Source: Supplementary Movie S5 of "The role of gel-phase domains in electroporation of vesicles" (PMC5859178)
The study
The authors apply electric pulses of increasing strength to giant unilamellar vesicles (GUVs; synthetic lipid bilayers, no cells) made of DPhPC (fluid-phase at room temperature), DPPC (gel-phase) or mixtures of both, and film the responses.

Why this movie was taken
It shows a "homogeneous" GUV of 80 mol% DPPC and 20 mol% DPhPC, meaning no separate domains were visible by fluorescence before pulsing; Movie S6 shows a GUV with visible domains. One 500 µs pulse of 890 V/mm is applied (the supplement calls it the fourth pulse, the legend of Fig. 6 the third), after earlier pulses. A title card comes first. Before and after the pulse, the GUV is in fluorescence mode, with a label for scanning in z (bottom to top planes); DOPE-RhoB dye prefers fluid-phase membrane, so gel domains would look dark. Around the pulse it is in bright field; sucrose inside and glucose outside give contrast, and contrast loss reports permeability. Playback is 3.4 times real speed; recording was about 10 to 25 frames per s; no clock is known. Scale bar 10 µm.

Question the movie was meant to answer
How do the shape, size, contrast and membrane of this GUV respond to the pulse, if at all?

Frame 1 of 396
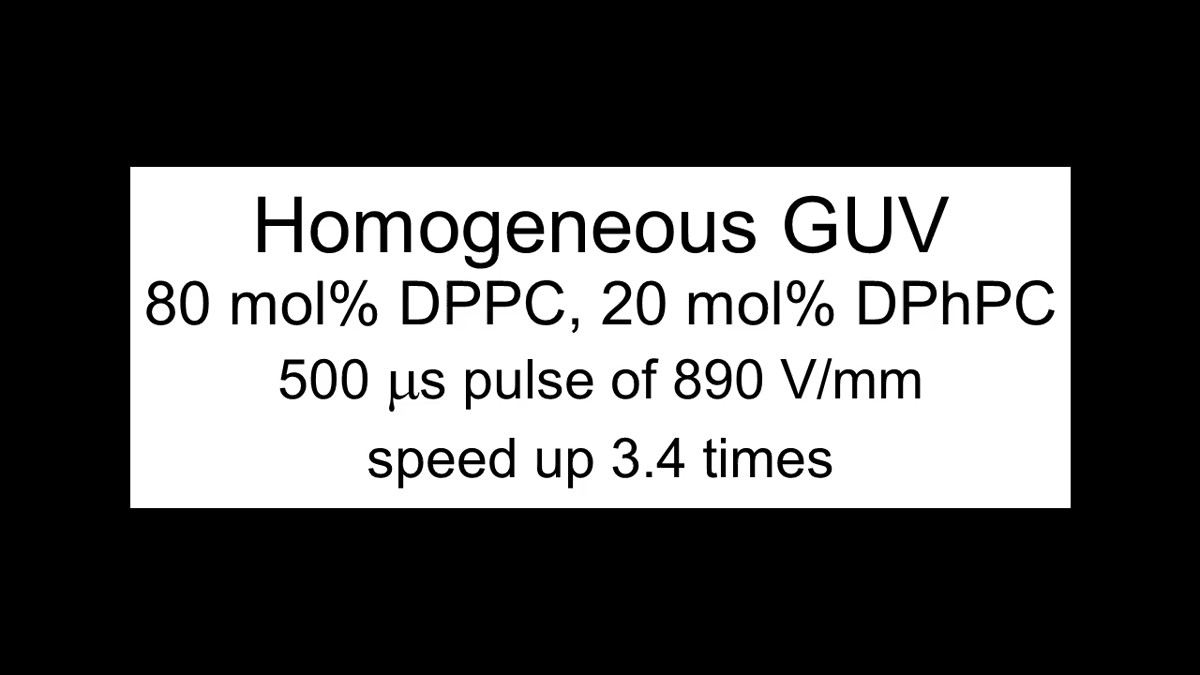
The system is a single giant vesicle, a closed lipid bilayer with no proteins or cytoskeleton, so any response must come from the lipids and the solutions around them. At room temperature, DPPC packs its straight chains into a stiff gel with very slow lateral diffusion, whereas the branched chains of DPhPC stay fluid. At 80 mol% DPPC, gel should dominate; "homogeneous" means only that no domains were resolved by fluorescence, so smaller ones could still exist. The bilayer holds sucrose inside and glucose outside, and while it stays intact that difference persists as optical contrast.

The pulse will charge the membrane like a capacitor, most strongly at the two poles facing the electrodes. For a radius of 10 µm, a guess, 890 V/mm could in principle induce more than 10 V, far above the roughly 1 V that porates many fluid bilayers, so pores would probably limit the voltage. In other work, fluid vesicles deform and reseal quickly, while gel membranes resist deformation and may fold, crack or stay leaky.

The movie so far shows only the title card, giving composition and pulse, so the vesicle's present state is unknown. Earlier pulses may already have altered it.

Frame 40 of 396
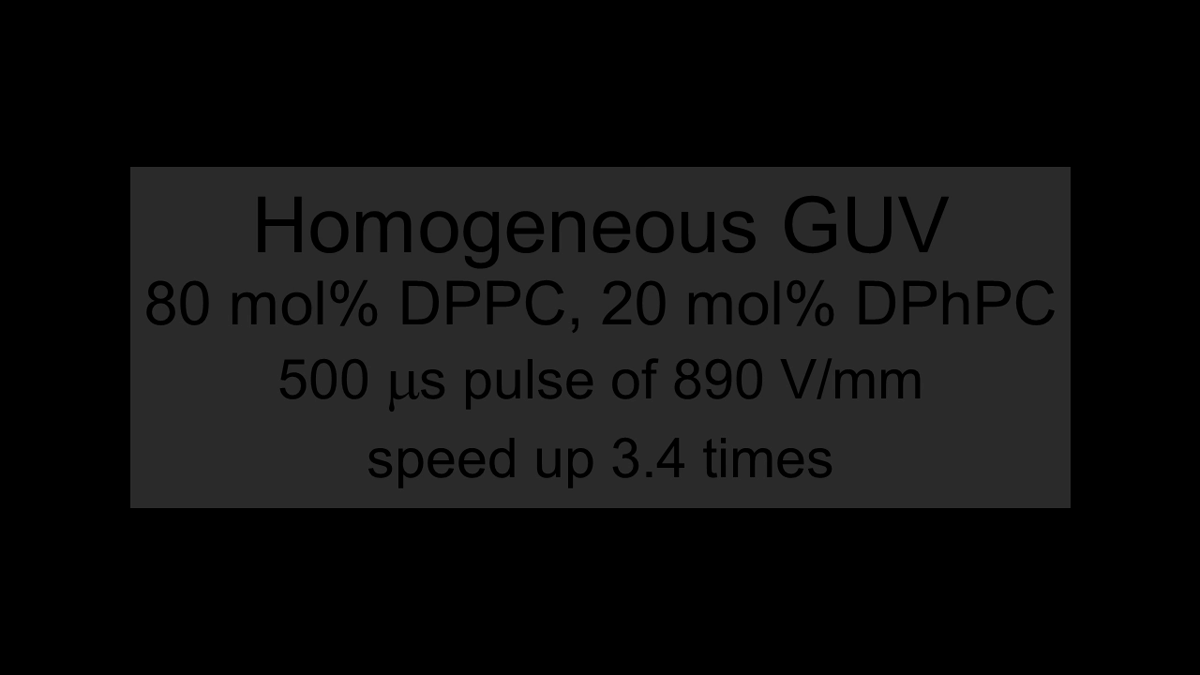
The vesicle has not yet appeared: the title card is only fading out, so this interval says nothing about the membrane's shape, contrast or permeability, and the dimming is an editing transition rather than a loss of dye or sugar contrast.

The fluorescence scan due next should set the baseline. If the DOPE-RhoB dye is spread evenly from the bottom to the top planes, gel and fluid lipids are mixed below the resolution of the microscope; dark patches would mean gel domains large enough to resolve. The scan should also show whether the earlier pulses left folds, gaps or attached lipid in this gel-rich bilayer, which matters because slow diffusion in gel DPPC could probably preserve such damage, and it could then be mistaken for an effect of this pulse.

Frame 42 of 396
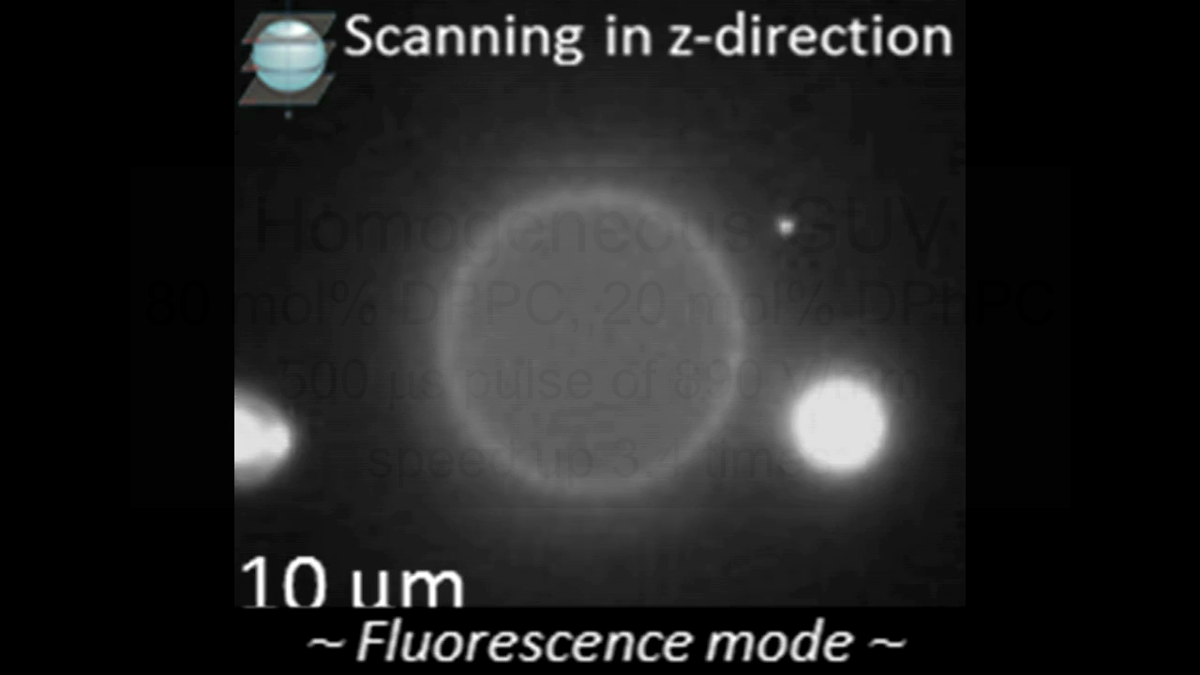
The vesicle is now visible, and it is a closed, nearly circular shell whose DOPE-RhoB rim is smooth and continuous in this plane. The earlier pulses have therefore left no resolvable gap, fold or bud here, though the other planes remain unchecked until the scan moves through them. The dye, which prefers fluid lipid, shows no large dark patch, so gel and fluid lipids are mixed at least down to the optical resolution; smaller gel domains could still be present. Faint lettering across the vesicle is residue of the title card, not domains.

The grey interior is probably out-of-focus light from the membrane above and below, not dye in the lumen. The weak rim fits one or few bilayers, whereas the far brighter compact neighbours are probably multilamellar or lipid-filled. A round outline suggests little slack membrane, but a stiff gel shell could also hold this shape. Sugar contrast cannot be judged in fluorescence.

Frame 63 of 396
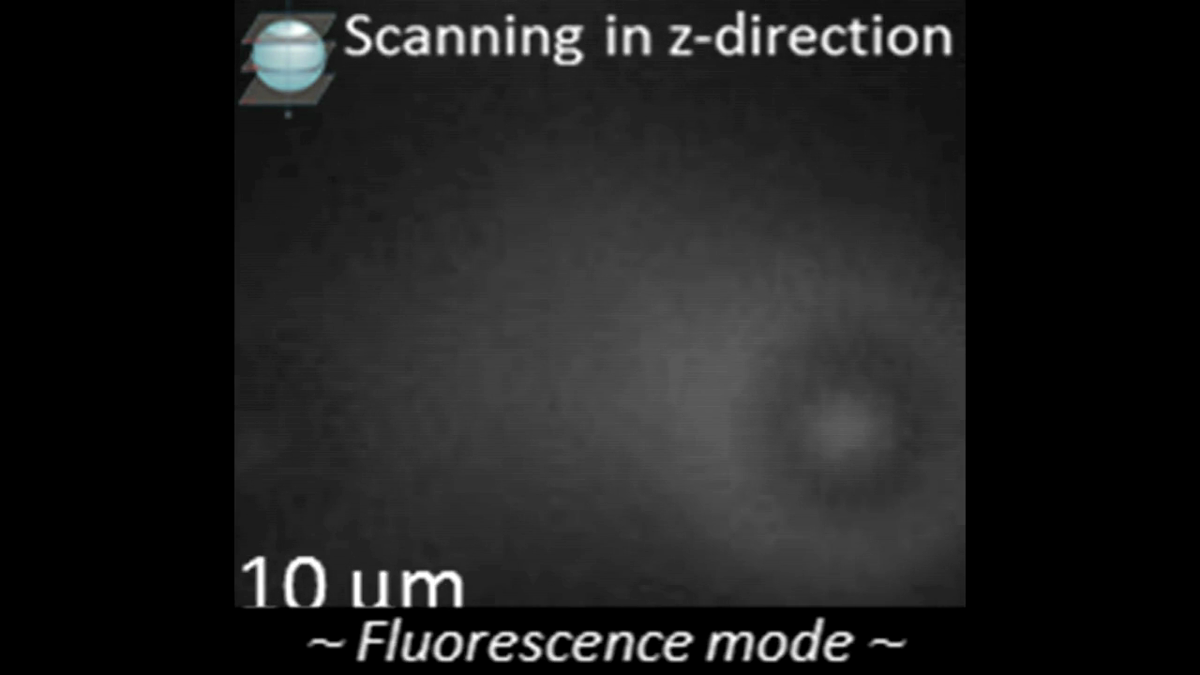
The vesicle itself is not shrinking or dissolving. The focus is passing from a wide section of a roughly spherical shell, not yet given this pulse, through one of its caps and beyond, then apparently starting back. The DOPE-RhoB ring narrows smoothly around nearly the same centre, from about 20 to 10 µm across, and then becomes a soft central spot, as expected at the cap of a closed sphere, before blurring away. Neighbours blur in the same sweep, and the halo around one sharpens again by the end. Sucrose-filled vesicles sink in glucose, so this is probably the lower cap, although the frames do not prove direction.

Through the sections still in focus, the rim stays continuous and no dark patch appears, which supports mixing of gel and fluid lipid above the resolution limit. The last part, out of focus, cannot test for small domains or defects. If the field is horizontal, as is usual, the electrode-facing poles lie on the sideways rim, not at these vertical caps.

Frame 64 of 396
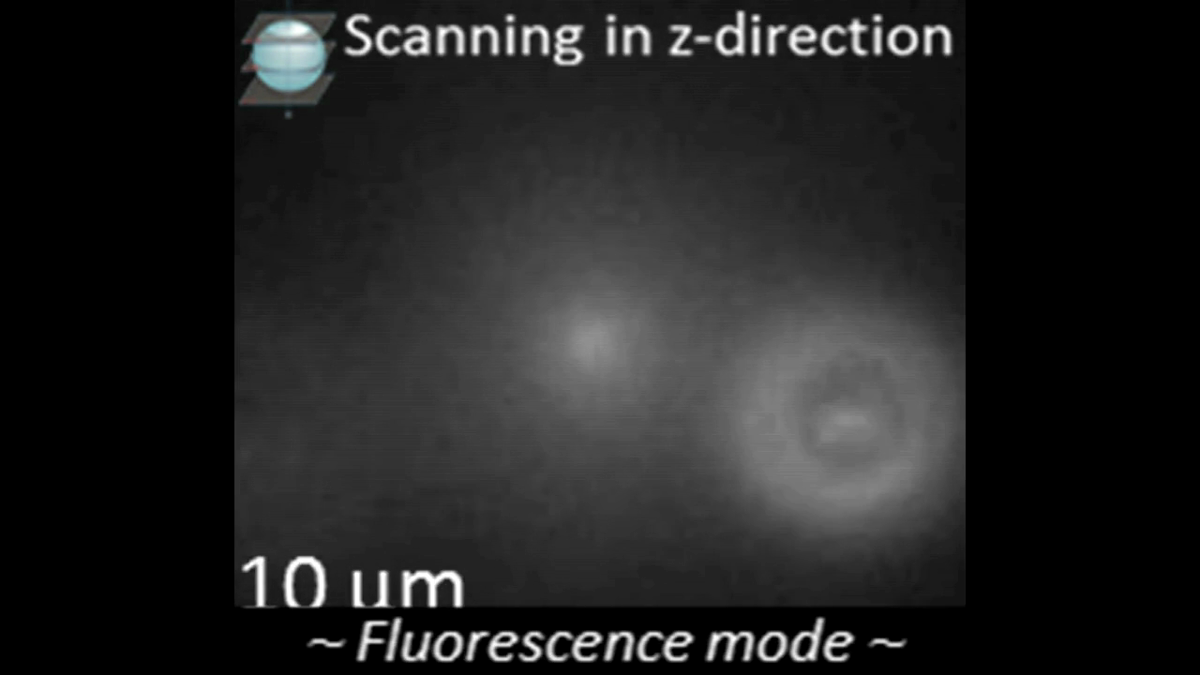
The vesicle itself has probably not changed. The focus has jumped back toward the cap it had passed, so the bilayer's tip now appears as one soft DOPE-RhoB spot where only diffuse haze remained. Near a sphere's pole the membrane lies almost flat in the focal plane, so a section there gives a small filled patch instead of a ring. The neighbour changes in the same single step, from a faint halo to a brighter ring around an elongated core, which points to a shared focus shift rather than lipid moving within either object.

The spot fades smoothly outward with no dark patch, but it is too blurred to exclude small gel domains, and a lipid clump near the pole could look similar. If it is the cap, it should widen into a closed ring as the focus moves inward. The neighbour's core may be enclosed lipid, though defocus could produce much of its ring.

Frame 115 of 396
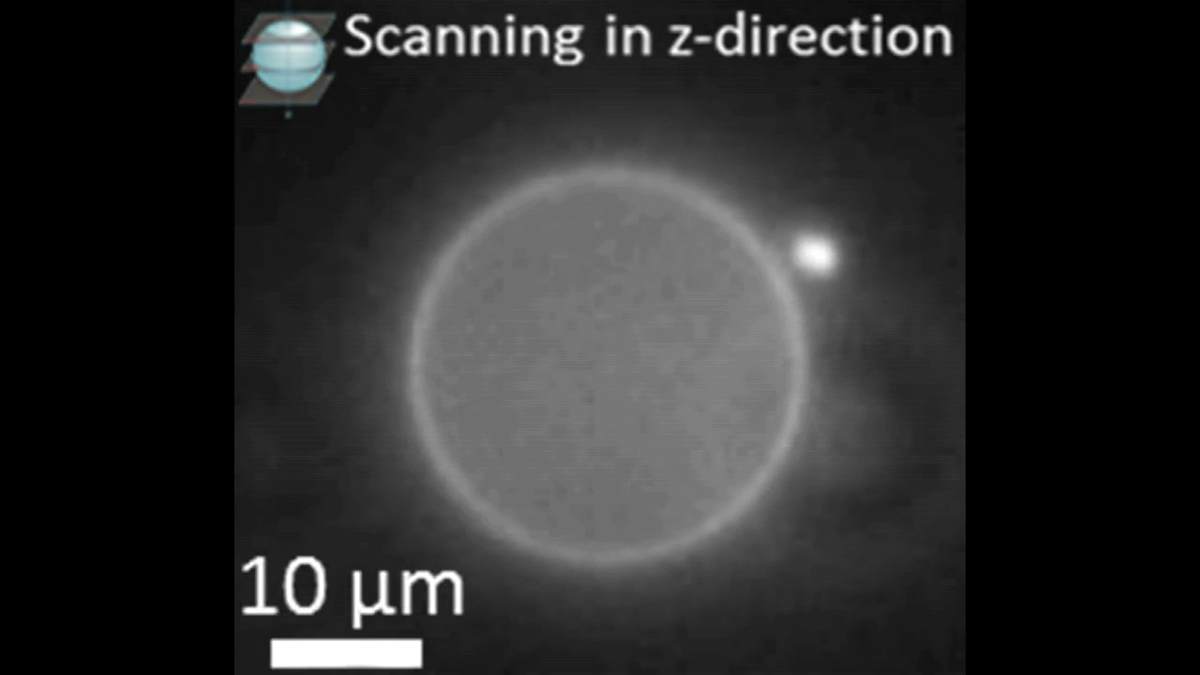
The vesicle holds its closed, spherical form while the focus climbs from the cap to near the equator. The soft DOPE-RhoB spot opens into a widening ring, confirming that it was the membrane's cap rather than a lipid clump. The compact neighbours sharpen while the ring is still small, as expected for objects settled on the same floor, so this is probably the lower half.

The rim stays thin and continuous, without resolved dark patches, extending the evidence for optical homogeneity up to the equator; the upper half is untested. Its temporary brightening beside the neighbour is probably that object's stray light, not a fluid-rich domain. A small lipid-rich particle comes into focus just outside the rim near the equator; it may be tethered there, but no link is visible.

The scale bar gives a radius near 13 µm rather than my guessed 10, so the nominal unporated polar voltage rises to about 17 V.

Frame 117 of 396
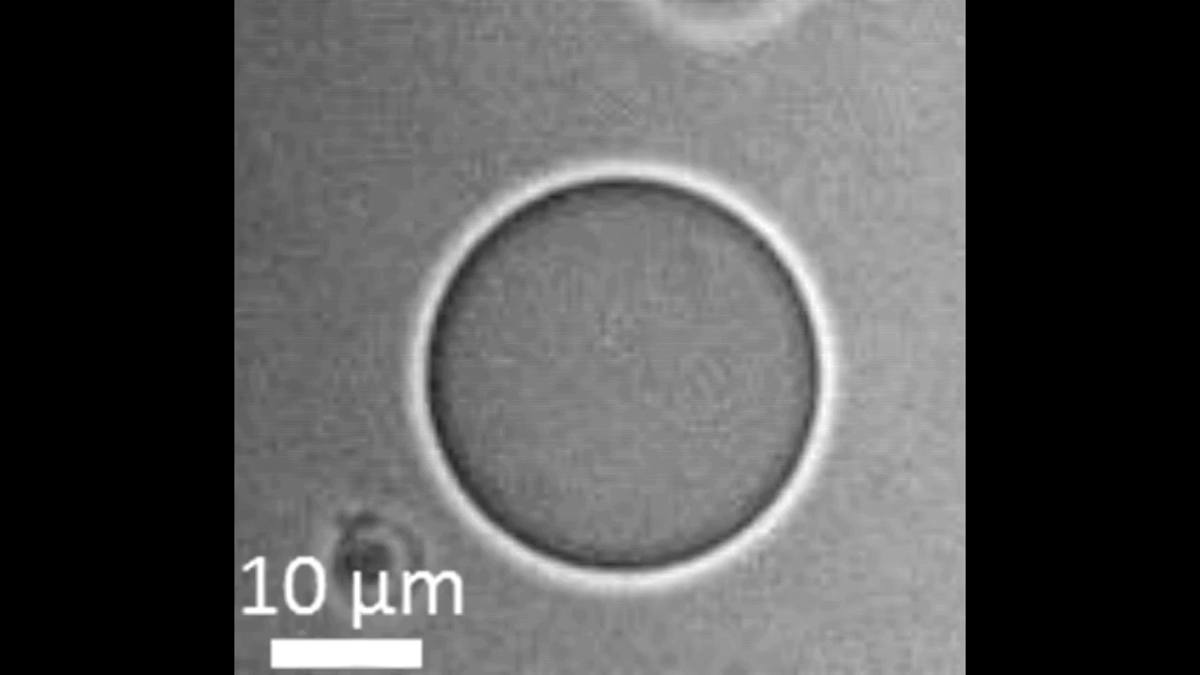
The vesicle is now in bright field, apparently still awaiting the pulse, and its bilayer is holding the sugar gradient. Sucrose inside refracts more strongly than glucose outside, giving the darker interior and the sharp bright-and-dark edge. Enough of that difference survives all around the rim to show that earlier pulses did not leave it fully leaky, though slow or partial leakage cannot be excluded without a baseline.

The outline is nearly circular, with a radius still close to 13 µm, so no resolvable deformation or lipid loss has occurred. There are no visible folds or gaps, but a stiff gel shell and a tense fluid one would look alike at rest.

The scan stopped near the equator, so the far half remains untested for domains. The lipid-rich particle beside the rim is no longer evident and different neighbours appear, which weakens the tether idea, although bright field may simply not reveal it and the time gap is unknown.

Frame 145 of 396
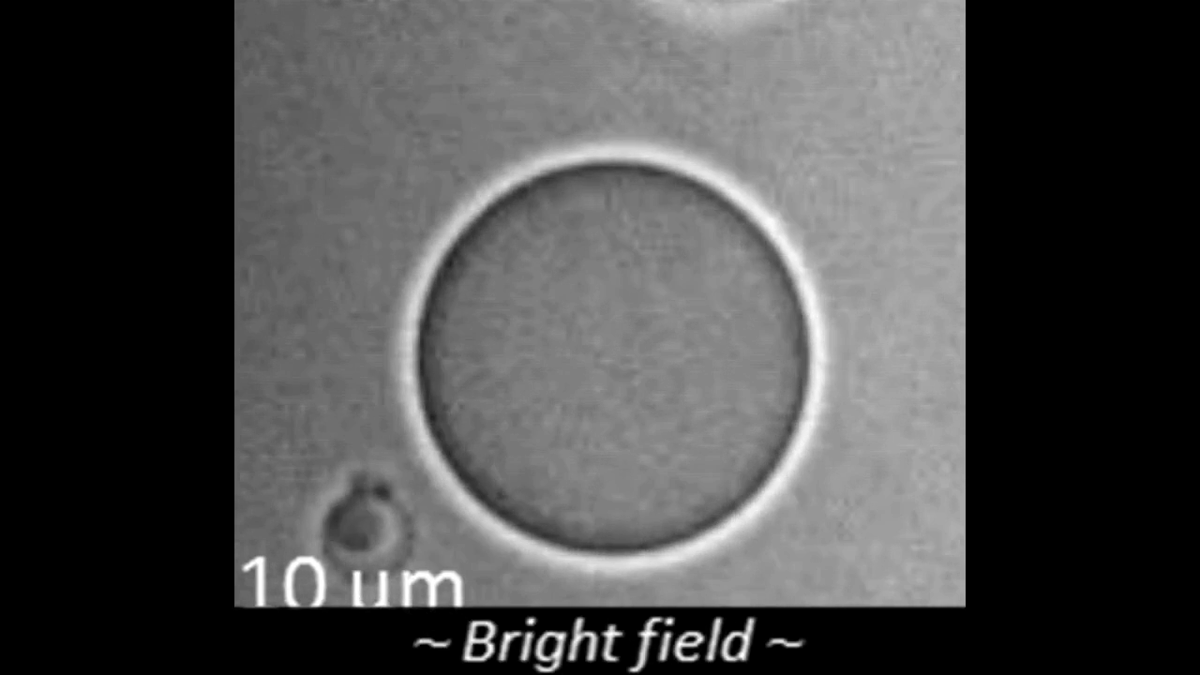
The vesicle is still at rest, and its bilayer holds both its shape and its sugar gradient: the outline stays circular at a radius of about 13 µm, and the dark interior and sharp rim do not fade. This provides the short baseline missing from my last note. Any pores left by earlier pulses are not leaking sugar fast enough to change contrast over this interval, although slow leakage would probably go unnoticed.

The vesicle drifts slightly, but its neighbours shift in nearly the same direction, so gentle bath flow or stage movement is more likely than a response of this membrane.

No pulse response is visible. A 500 µs pulse is far shorter than the spacing between recorded frames, so its brief charging and deformation could be missed, but no lasting fold, crack, shrinkage or contrast loss has appeared. A stable starting state will make any later change easier to attribute to the pulse.

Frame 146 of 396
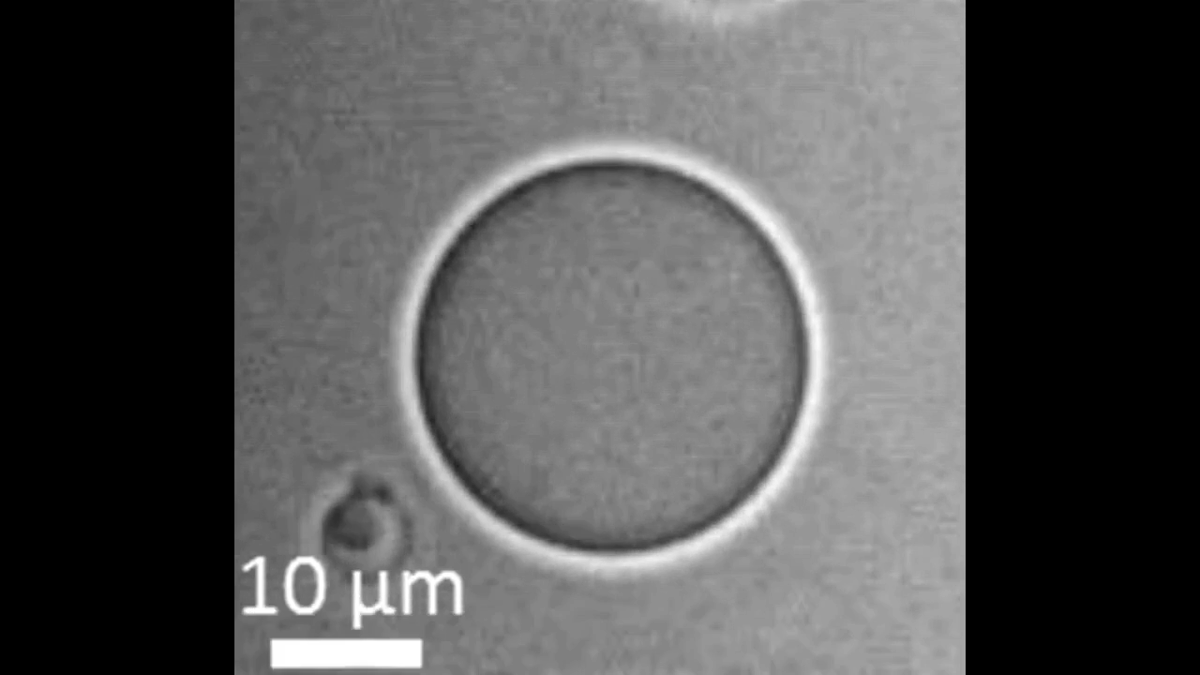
The vesicle has not changed: its bilayer still encloses the sucrose in a circular outline about 13 µm in radius, with the same dark interior and unbroken, sharp rim. The neighbour beside it also stays in place, and the only real difference is that the caption gives way to the full scale bar.

This does not show whether the pulse has been delivered. A single frame step is too short to reveal slow sugar leakage, and the roughly 500 µs of membrane charging could fall between recorded frames. It does mean that no lasting deformation, fold or large opening has formed by now. A stiff gel-rich shell could in principle take a pulse with little visible change of shape, so gradual contrast loss over the coming frames would be a more telling sign of persistent pores than the outline alone.

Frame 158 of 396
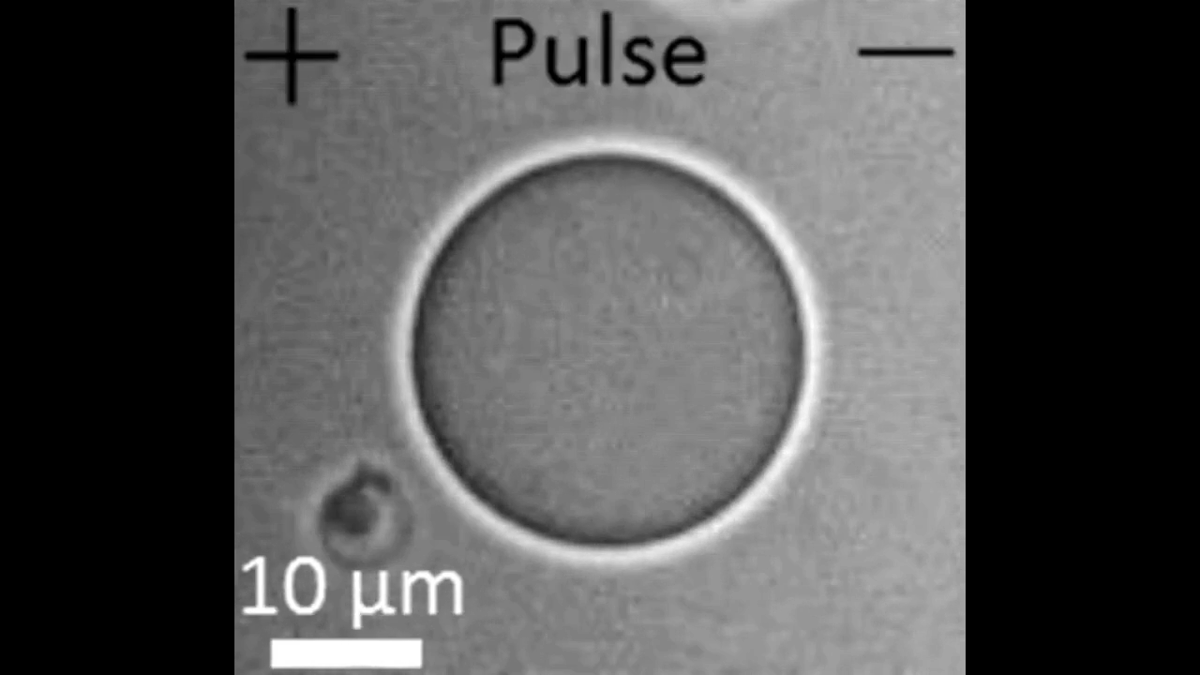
The electrodes are now marked, but the vesicle still shows no response: its outline stays circular at a radius of about 13 µm, with a continuous rim and no visible loss of sugar contrast. It drifts slightly, as it did before, and does not stretch. The marker shows roughly when the pulse is applied, but it cannot prove that this frame caught the 500 µs itself.

The polarity signs put the field across the image plane, confirming that the two most strongly charged poles lie on the visible rim. With no resting potential, both poles should reach similar voltage magnitudes, and neither shows a gap or flattening. In low-conductivity sugar solutions, charging can take about as long as the pulse, so my 17 V is only an unporated steady-state upper limit. Pores too small to resolve may form without reshaping a stiff gel shell; the next frames must show whether damage persists.

